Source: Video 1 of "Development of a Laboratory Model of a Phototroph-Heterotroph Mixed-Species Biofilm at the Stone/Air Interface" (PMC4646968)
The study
The authors grow the cyanobacterium Synechocystis PCC 6803 with GFP-expressing Escherichia coli K12 on limestone in a drip flow reactor, as a laboratory model of the biofilms that live on stone monuments, and test how it responds to various conditions.

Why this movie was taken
A mature biofilm was dried for 1 h under sterile air, then placed in a chamber at 25°C while relative humidity was raised gradually from 28 to 90%. Green is GFP in E. coli; red is autofluorescence of Synechocystis photosynthetic pigments. Live confocal z-scans (10× dry objective) were taken every 5 min over 90 min; how movie frames map to these times is not stated. The large panel is a face-on view; the strips at the right and below are side views through the depth; the small inset at lower right is an overview. Scale bar appears to read 150 µm.

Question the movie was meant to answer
Does the green or red fluorescence of a dried biofilm change as humidity rises, and if so when and where?

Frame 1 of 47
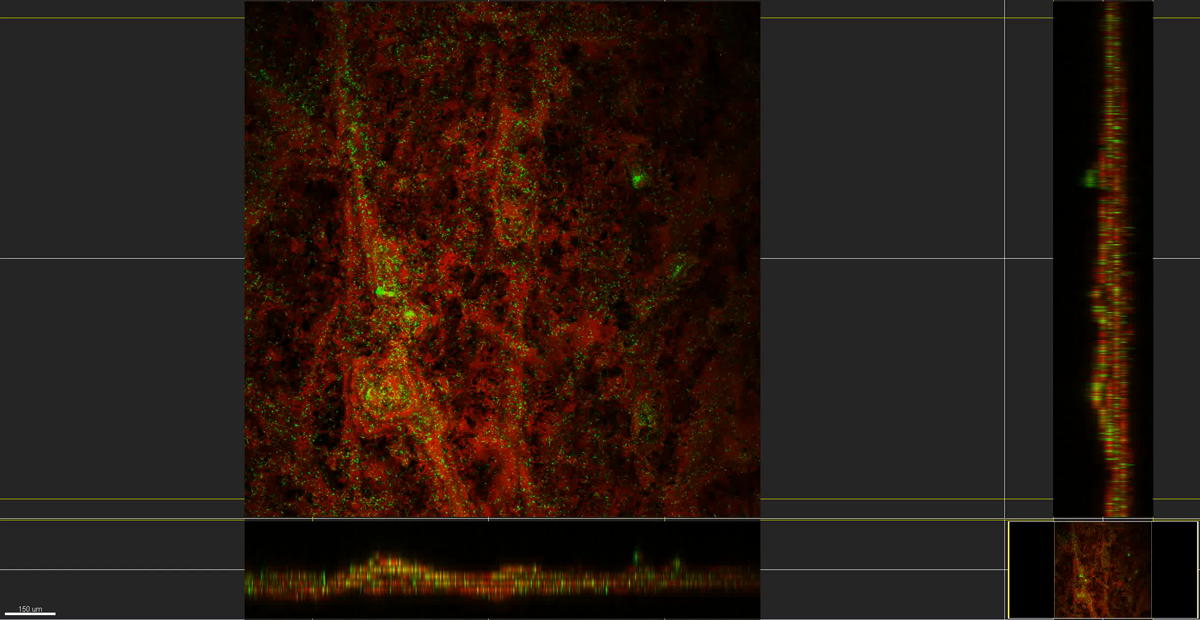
Two partners form this biofilm on limestone. Synechocystis fixes carbon by photosynthesis, and E. coli, a heterotroph, probably lives on organic carbon it releases, both held in a matrix of secreted polymers. On stone exposed to air, water is the limiting resource: drying concentrates the cytoplasm, collapses the matrix and slows or halts metabolism. The experiment asks whether water vapour alone, without liquid, changes either partner's signal. Synechocystis autofluorescence reports its pigments and how absorbed energy is dissipated; in desiccation-tolerant cyanobacteria, drying quenches it and rewetting restores it. GFP reports protein already made by E. coli, and its brightness also depends on cytoplasmic pH and hydration, so a change need not mean growth.

At this starting point, presumably dried and near 28% humidity, both partners still fluoresce, so pigments and folded GFP have survived to some extent, though this does not prove viability. Synechocystis forms a patchy, near-continuous mat with raised ridges, perhaps folds from drying or growth shaped by the dripping medium. E. coli is scattered through it as fine points, is denser on the ridges, and forms a few compact clusters; the side views show some standing above the mat, where humid air would reach them first. Dark gaps could be thin biofilm or quenched cells.

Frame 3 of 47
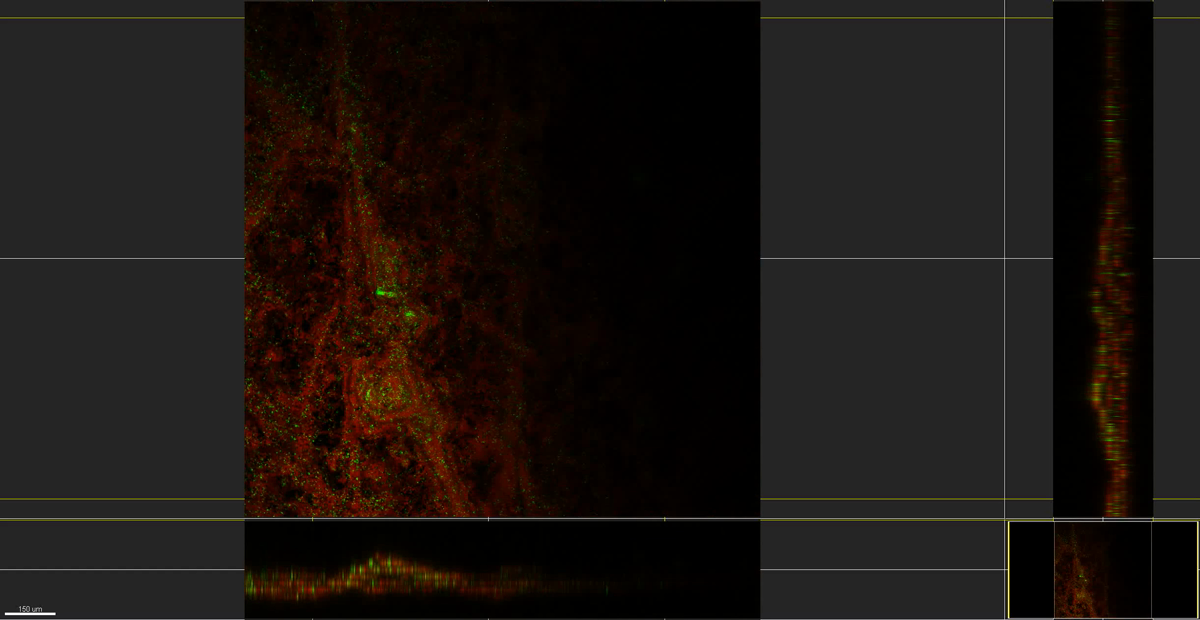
Both partners lose signal together, but this is hard to explain as a response of the cells. Synechocystis pigment fluorescence and E. coli GFP fade first on the side with the two isolated raised clusters, then across the second ridge. By now that half is nearly black, and the main ridge is dimmer too.

Pigment quenching and a change in GFP brightness depend on separate processes in separate organisms, so two species should not darken along one smooth gradient that ignores ridges, gaps and depth. The side views show the mat fading through its whole thickness without lifting or sinking, and the surviving ridge and its bright E. coli clusters keep their places, which argues against detachment or marked swelling. Blocked light, perhaps from condensation or a shadow in the optical path, is the likeliest cause. A hydration front altering both signals remains possible but is less likely; recovery of the same pattern would show that the cells and their fluorophores had persisted.

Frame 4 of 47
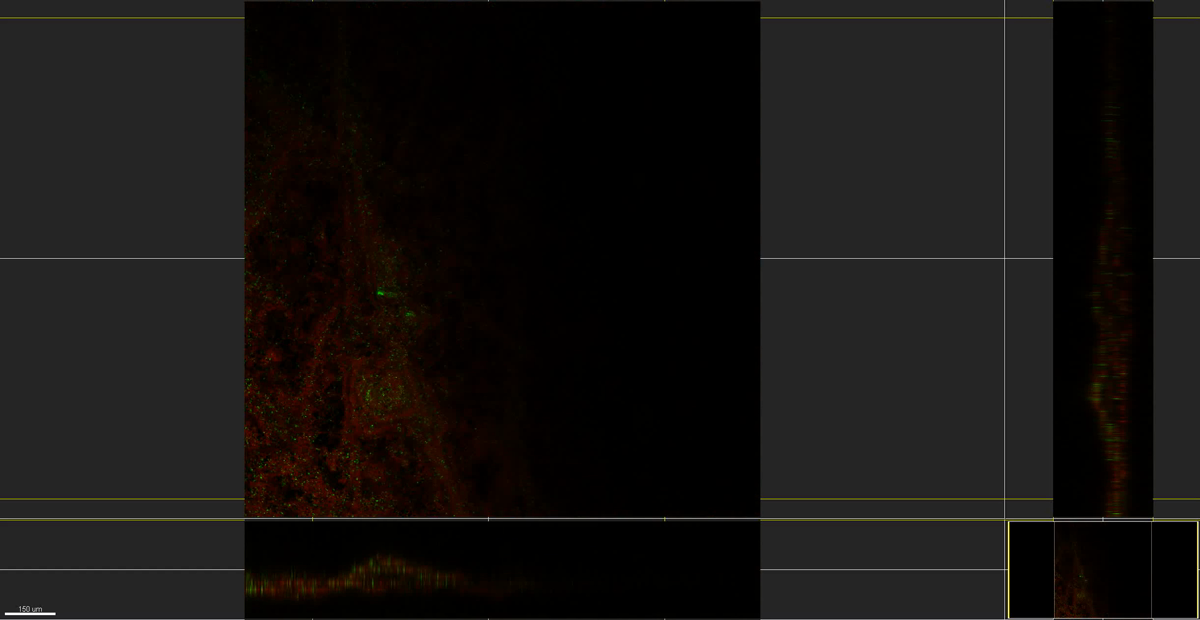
Neither partner shows the recovery expected of rewetted cells. Synechocystis autofluorescence and E. coli GFP both fall further as the darkening crosses the main ridge, leaving the mat on its far flank, especially its lower part, as the brightest remainder. In desiccation-tolerant cyanobacteria, rehydration usually raises pigment fluorescence, so this loss runs the other way.

Spatially, a humidity response also fits poorly. Water vapour should diffuse across about 1.5 mm of open air in well under a second, so uptake should differ mainly with biofilm thickness and matrix, yet ridge and flat mat dim along the same broad gradient. Bleaching by repeated scans should be more even.

The cells themselves seem to stay put: the compact E. coli clusters and the speckled mound on the ridge keep their positions, and the ridge keeps its height in side view, arguing against detachment, collapse or focus drift. Progressive light blockage, possibly by condensation, remains likeliest, though unproven.

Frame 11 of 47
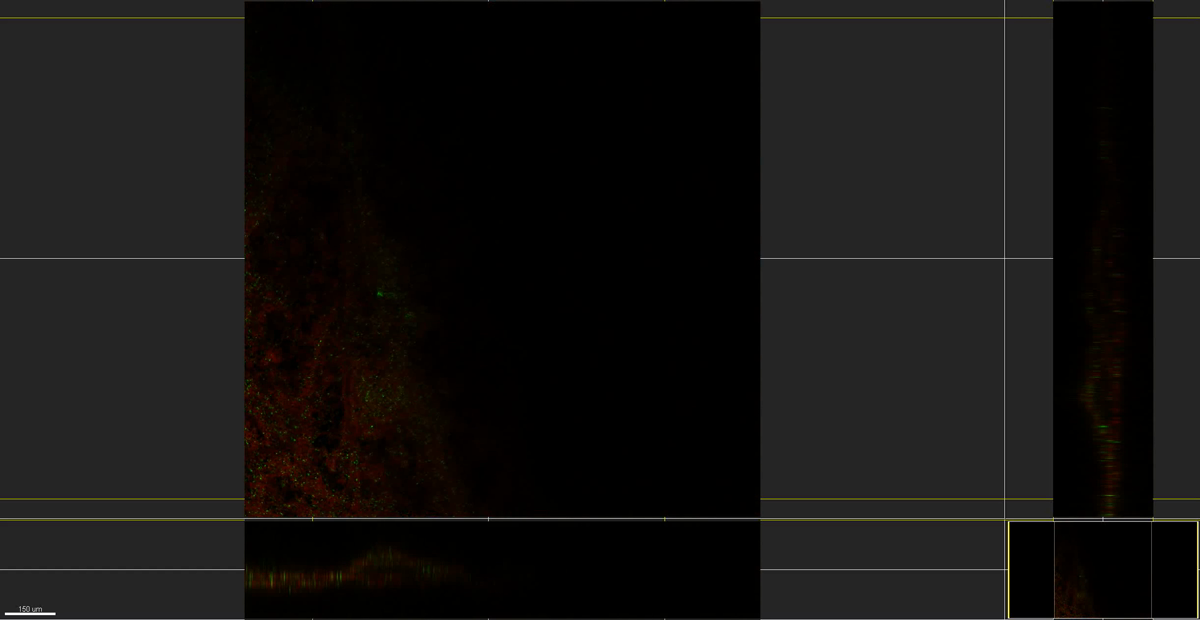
Neither partner shows a rehydration response yet. Synechocystis autofluorescence and E. coli GFP hold for about one frame on the far flank, drop together by frame 6, then creep up by only about a tenth and stay low. Switching off pigment excitation in one species would not dim GFP in the other, so a shared loss of light remains the better explanation. The main ridge fades more than the mat on its far flank, which stays brightest. On the speckled mound, pigment signal and GFP are both down to just under a fifth of their starting values, so neither species' signal outlasts the other there.

The cells remain: the compact E. coli clusters, the speckled mound and the mat's dark gaps keep their layout. In side view, the mat holds its depth until the last frame of this interval, when base and crest move toward the air together by about a quarter of the mat's thickness. Matrix swelling should raise the crest more than the base, so movement of the stone or focus is likelier. Because this move comes after the signal has already been lost, it cannot have caused the dimming.

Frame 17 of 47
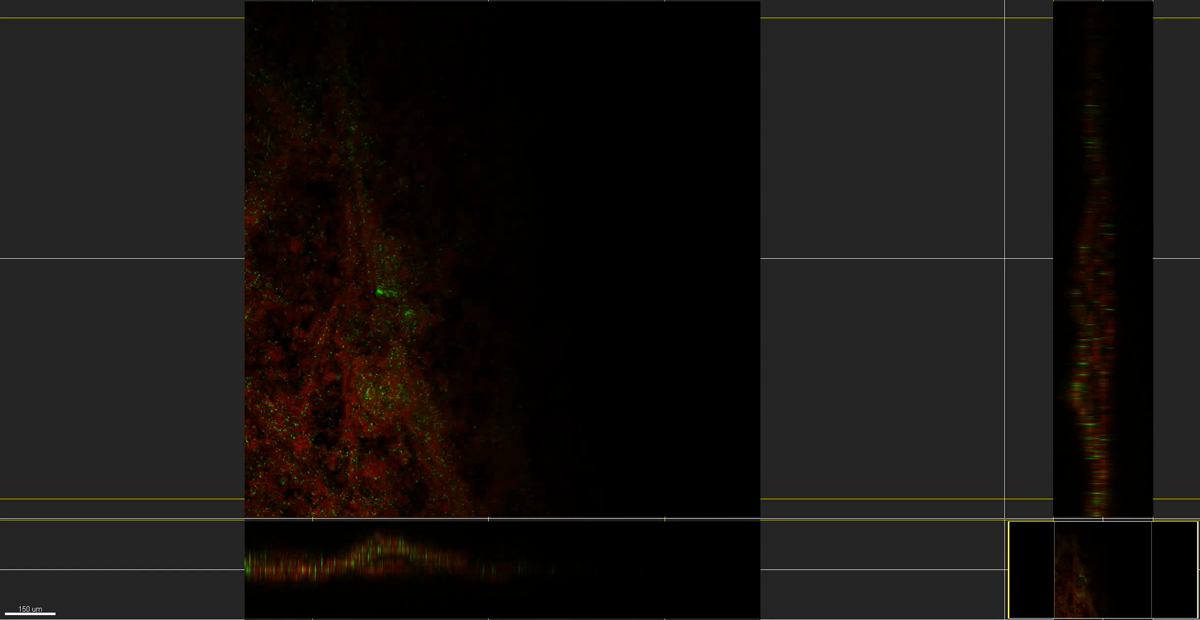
Synechocystis pigment fluorescence and E. coli GFP now recover together. After little change at first, both climb steadily, most strongly on the main ridge, where they more than double, and the visible mat extends back over the near slope and up the ridge. The compact E. coli clusters, speckled mound and dark gaps reappear in place, so the cells and fluorophores had persisted through the dim period; this rules out lasting bleaching, pigment breakdown or detachment there.

Rehydration could raise both signals by relieving pigment quenching and restoring GFP's surroundings, so it deserves more weight than I gave it. But the signals return along the gradient by which they faded, and the second ridge stays dark, so partial relief of blocked light fits at least as well.

In side view, the whole mat moves further toward the air within the first few frames, then holds still while most of the signal returns. Thin flank, slope and ridge crest move equally, by about two-fifths of the mat's thickness, with a sideways step of about 5 µm. Swelling should lift the thick ridge more than the thin mat, so stone, stage or focus movement is the likelier cause.

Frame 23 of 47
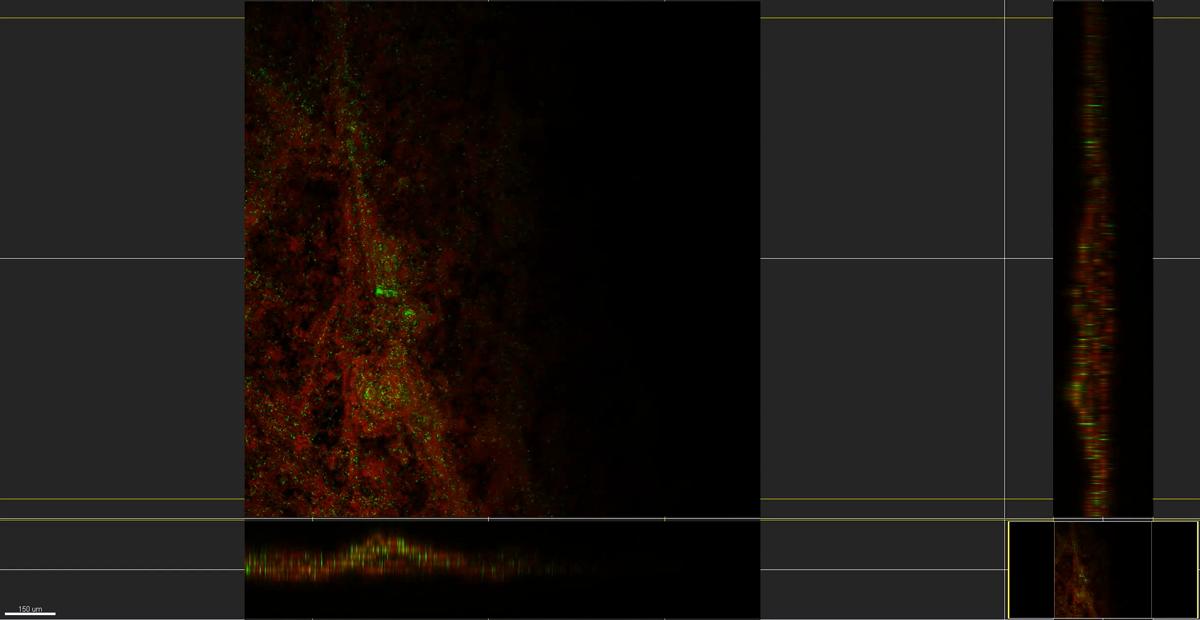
Synechocystis pigment fluorescence and E. coli GFP keep recovering together, and the recovery moves outward. Both rise by nearly half on the speckled mound, then mat becomes faintly visible down its near slope toward the still-dark second ridge. The compact E. coli clusters and the mound sharpen in place, so the GFP gain probably comes from existing cells rather than growth.

The lower far flank, already the brightest mat, gains only about a tenth, and its Synechocystis is now back near the pigment brightness it had at the start. If rising humidity were relieving pigment quenching everywhere, that mat should brighten as strongly as the ridge, unless it had already rehydrated. A retreating edge of blocked light explains the uneven gain more simply, though a patchy rehydration response is not excluded.

In side view, base and crest now hold nearly steady while the signal rises. Neither continued swelling nor further focus movement is therefore needed to explain this recovery, and the earlier upward shift has not visibly continued.

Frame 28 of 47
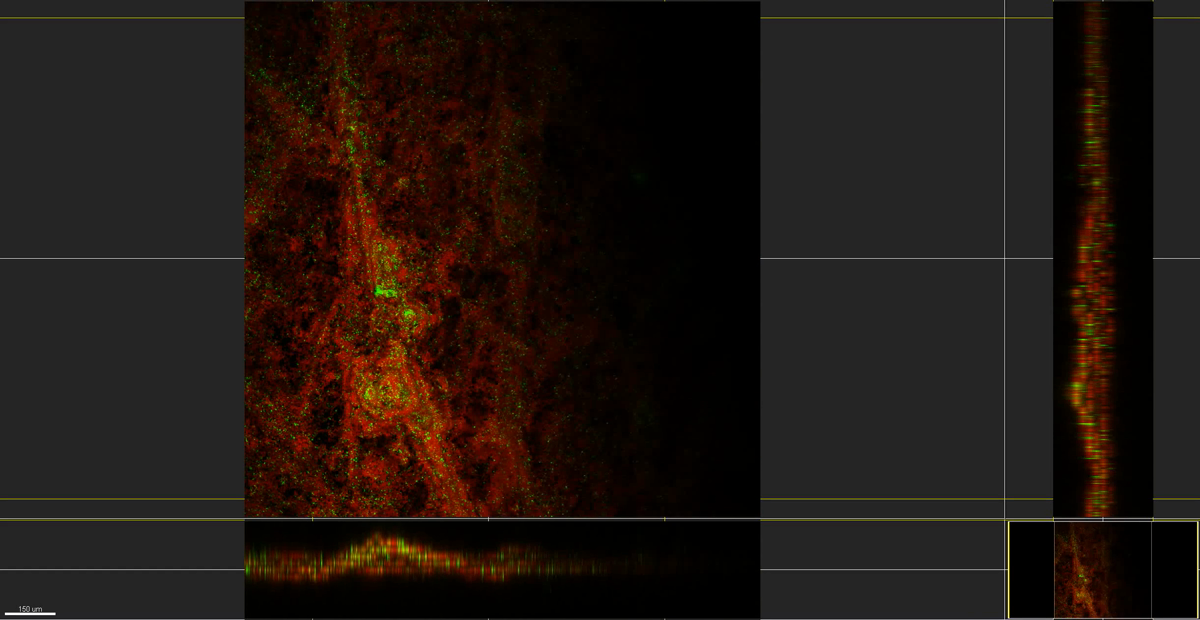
Synechocystis and E. coli on the second ridge now regain detectable fluorescence, so these cells were hidden or quenched, not lost. After little change at first, the shared recovery comes in steps and is strongest near the end of the interval. The main ridge brightens most, then the second ridge and the mat between reappear; beyond it, faint GFP spots probably mark the isolated E. coli clusters.

On the speckled mound, Synechocystis pigment signal seems to gain more than GFP. Rehydration could do this by restoring phycobilisomes and photosystems to a less quenched state, which would be specific to the cyanobacterium. But unequal display thresholds could too, and the far flank gains only modestly, so a clearing optical obstruction still best explains the broad pattern, perhaps with some rehydration added.

In side view, base and crest stay put as they brighten, with no visible swelling, and the E. coli clusters do not spread, so growth is not needed to explain the gain.

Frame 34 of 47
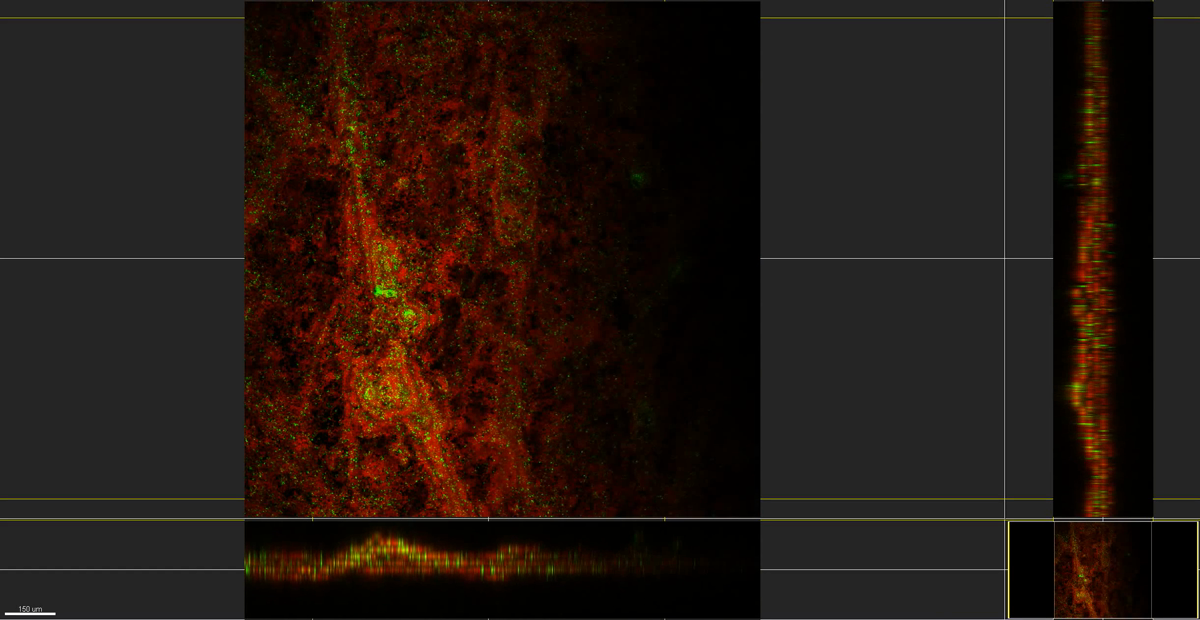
Synechocystis and E. coli on the second ridge recover most now, as the returning fluorescence moves further out across the biofilm. Pigment signal and GFP rise there together, slowly and then with a clear step near the end of the interval, until the ridge's outline and scattered E. coli are clear again, while the main ridge gains only modestly and the far flank barely changes.

One isolated E. coli cluster is now distinct, and in side view its GFP again stands above the mat, supporting my tentative identification. It looks rounder and more ring-edged than the compact wedge seen at the start; its matrix may have loosened while it was out of sight, or it may simply be viewed through an imperfect light path. Its survival in place argues against detachment or GFP breakdown. Such an exposed cluster should meet humid air early, yet it reappears among the last, in line with its place along the gradient. This favours a retreating optical obstruction over vapour uptake, though local rehydration could still contribute. The cluster showing before the surrounding Synechocystis probably reflects its dense GFP crossing the detection floor first.

The mat and ridges keep their height, so no swelling is evident.

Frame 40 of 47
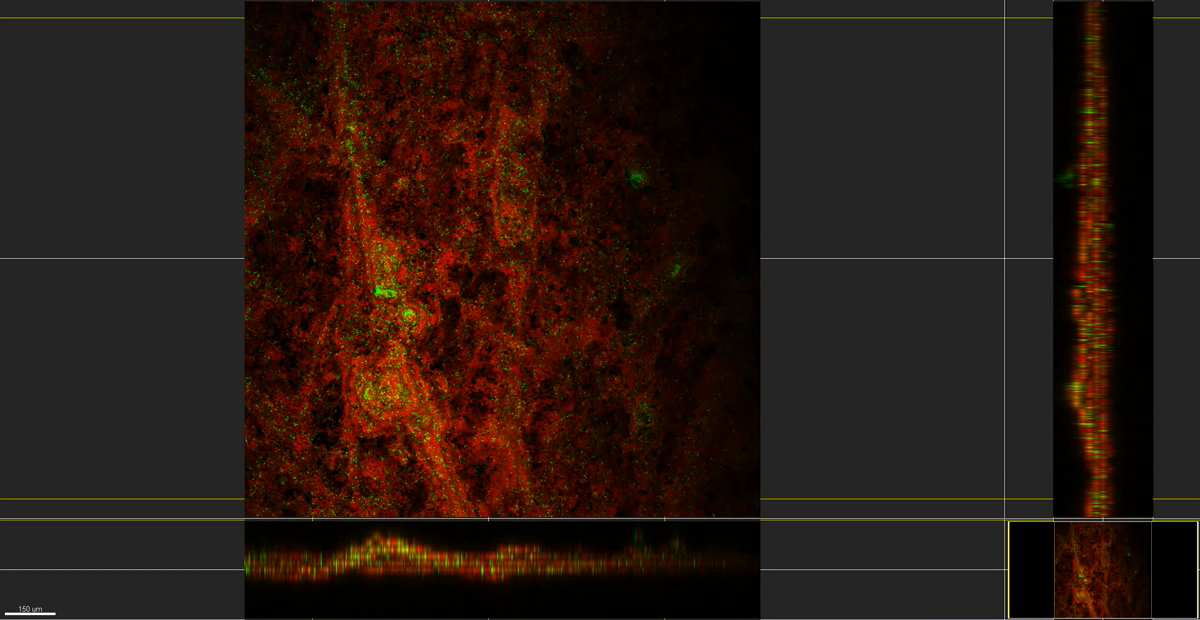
Synechocystis and E. coli beyond the second ridge are detectable again, so the recovery has now reached the part of the biofilm that faded first. Pigment fluorescence and GFP rise there in a few steps, and the second ridge still gains by about two-fifths, while the main ridge and far flank barely change. The outermost mat is still dim.

The recovery also slips back twice. In the last frame of the interval both signals fall by about a fifth or slightly less at the outer edge, a tenth on the second ridge and almost nothing on the far flank. Such a graded, shared reversal is hard to get from two species' physiology and points strongly to fluctuating light blockage.

Both isolated E. coli clusters are back in their original places, and in side view both stand above a thin mat. They are richer in GFP relative to pigment than the mat, so they are probably E. coli microcolonies; the second also carries pigment signal about as strong as its GFP, so Synechocystis may be mixed in. They sharpen without spreading, which argues against growth.

Dark gaps between the ridges persist while the mat around them recovers, favouring sparse or missing biofilm there over reversibly quenched cells. No swelling is evident.

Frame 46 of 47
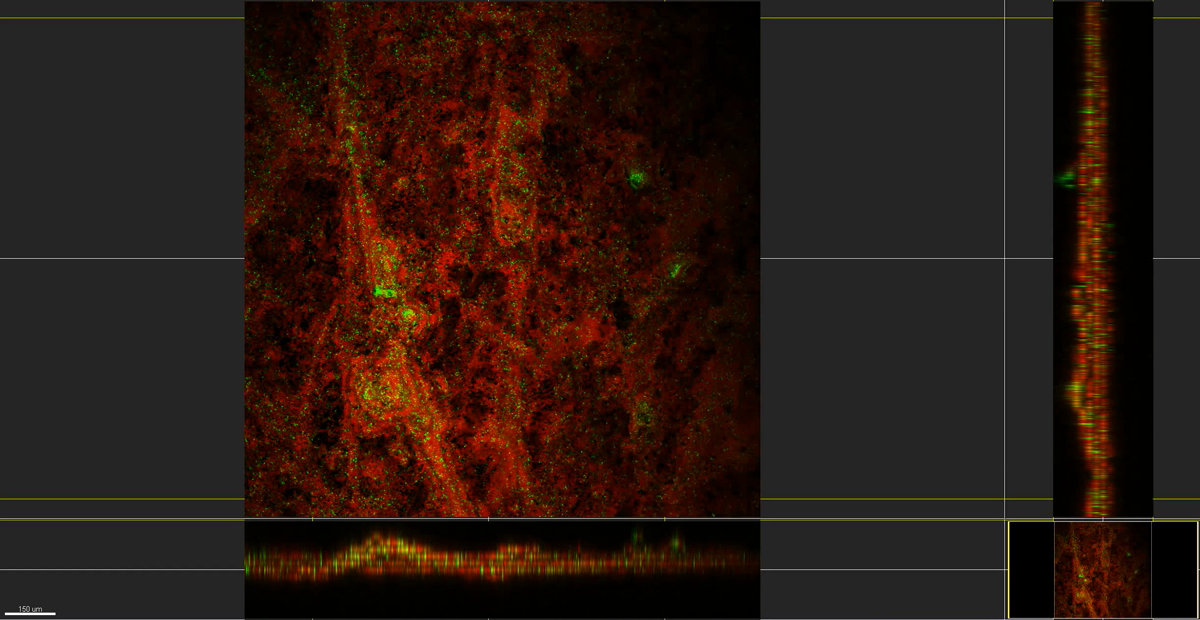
Synechocystis and E. coli at the outer edge continue a shared recovery, but in steps rather than slowly: one early in the interval restores the loss just before it, a near-plateau follows, and a second in the last frame lifts the outermost pigment signal by about half. The size of that last step grows outward, from nothing on the far flank and almost nothing on the main ridge to a few per cent on the second ridge. The outer mat about doubles over the interval, though its margin stays dim.

The two isolated E. coli microcolonies gain GFP by half or more in the same steps, and pigment signal around them gains at least as much. They do not spread or change height, so this is existing GFP becoming brighter or easier to see, not new growth.

The steady main ridge and far flank suggest a plateau there: either the cells have equilibrated with the humid air or the light path over them has cleared. The outward-growing step still fits clearing better, but condensation is a less comfortable cause than I implied, because rising humidity should promote it unless the surface was warming. Some rehydration therefore remains possible.

The biofilm's cells and fluorophores have survived in place; fluorescence alone does not show that metabolism resumed.

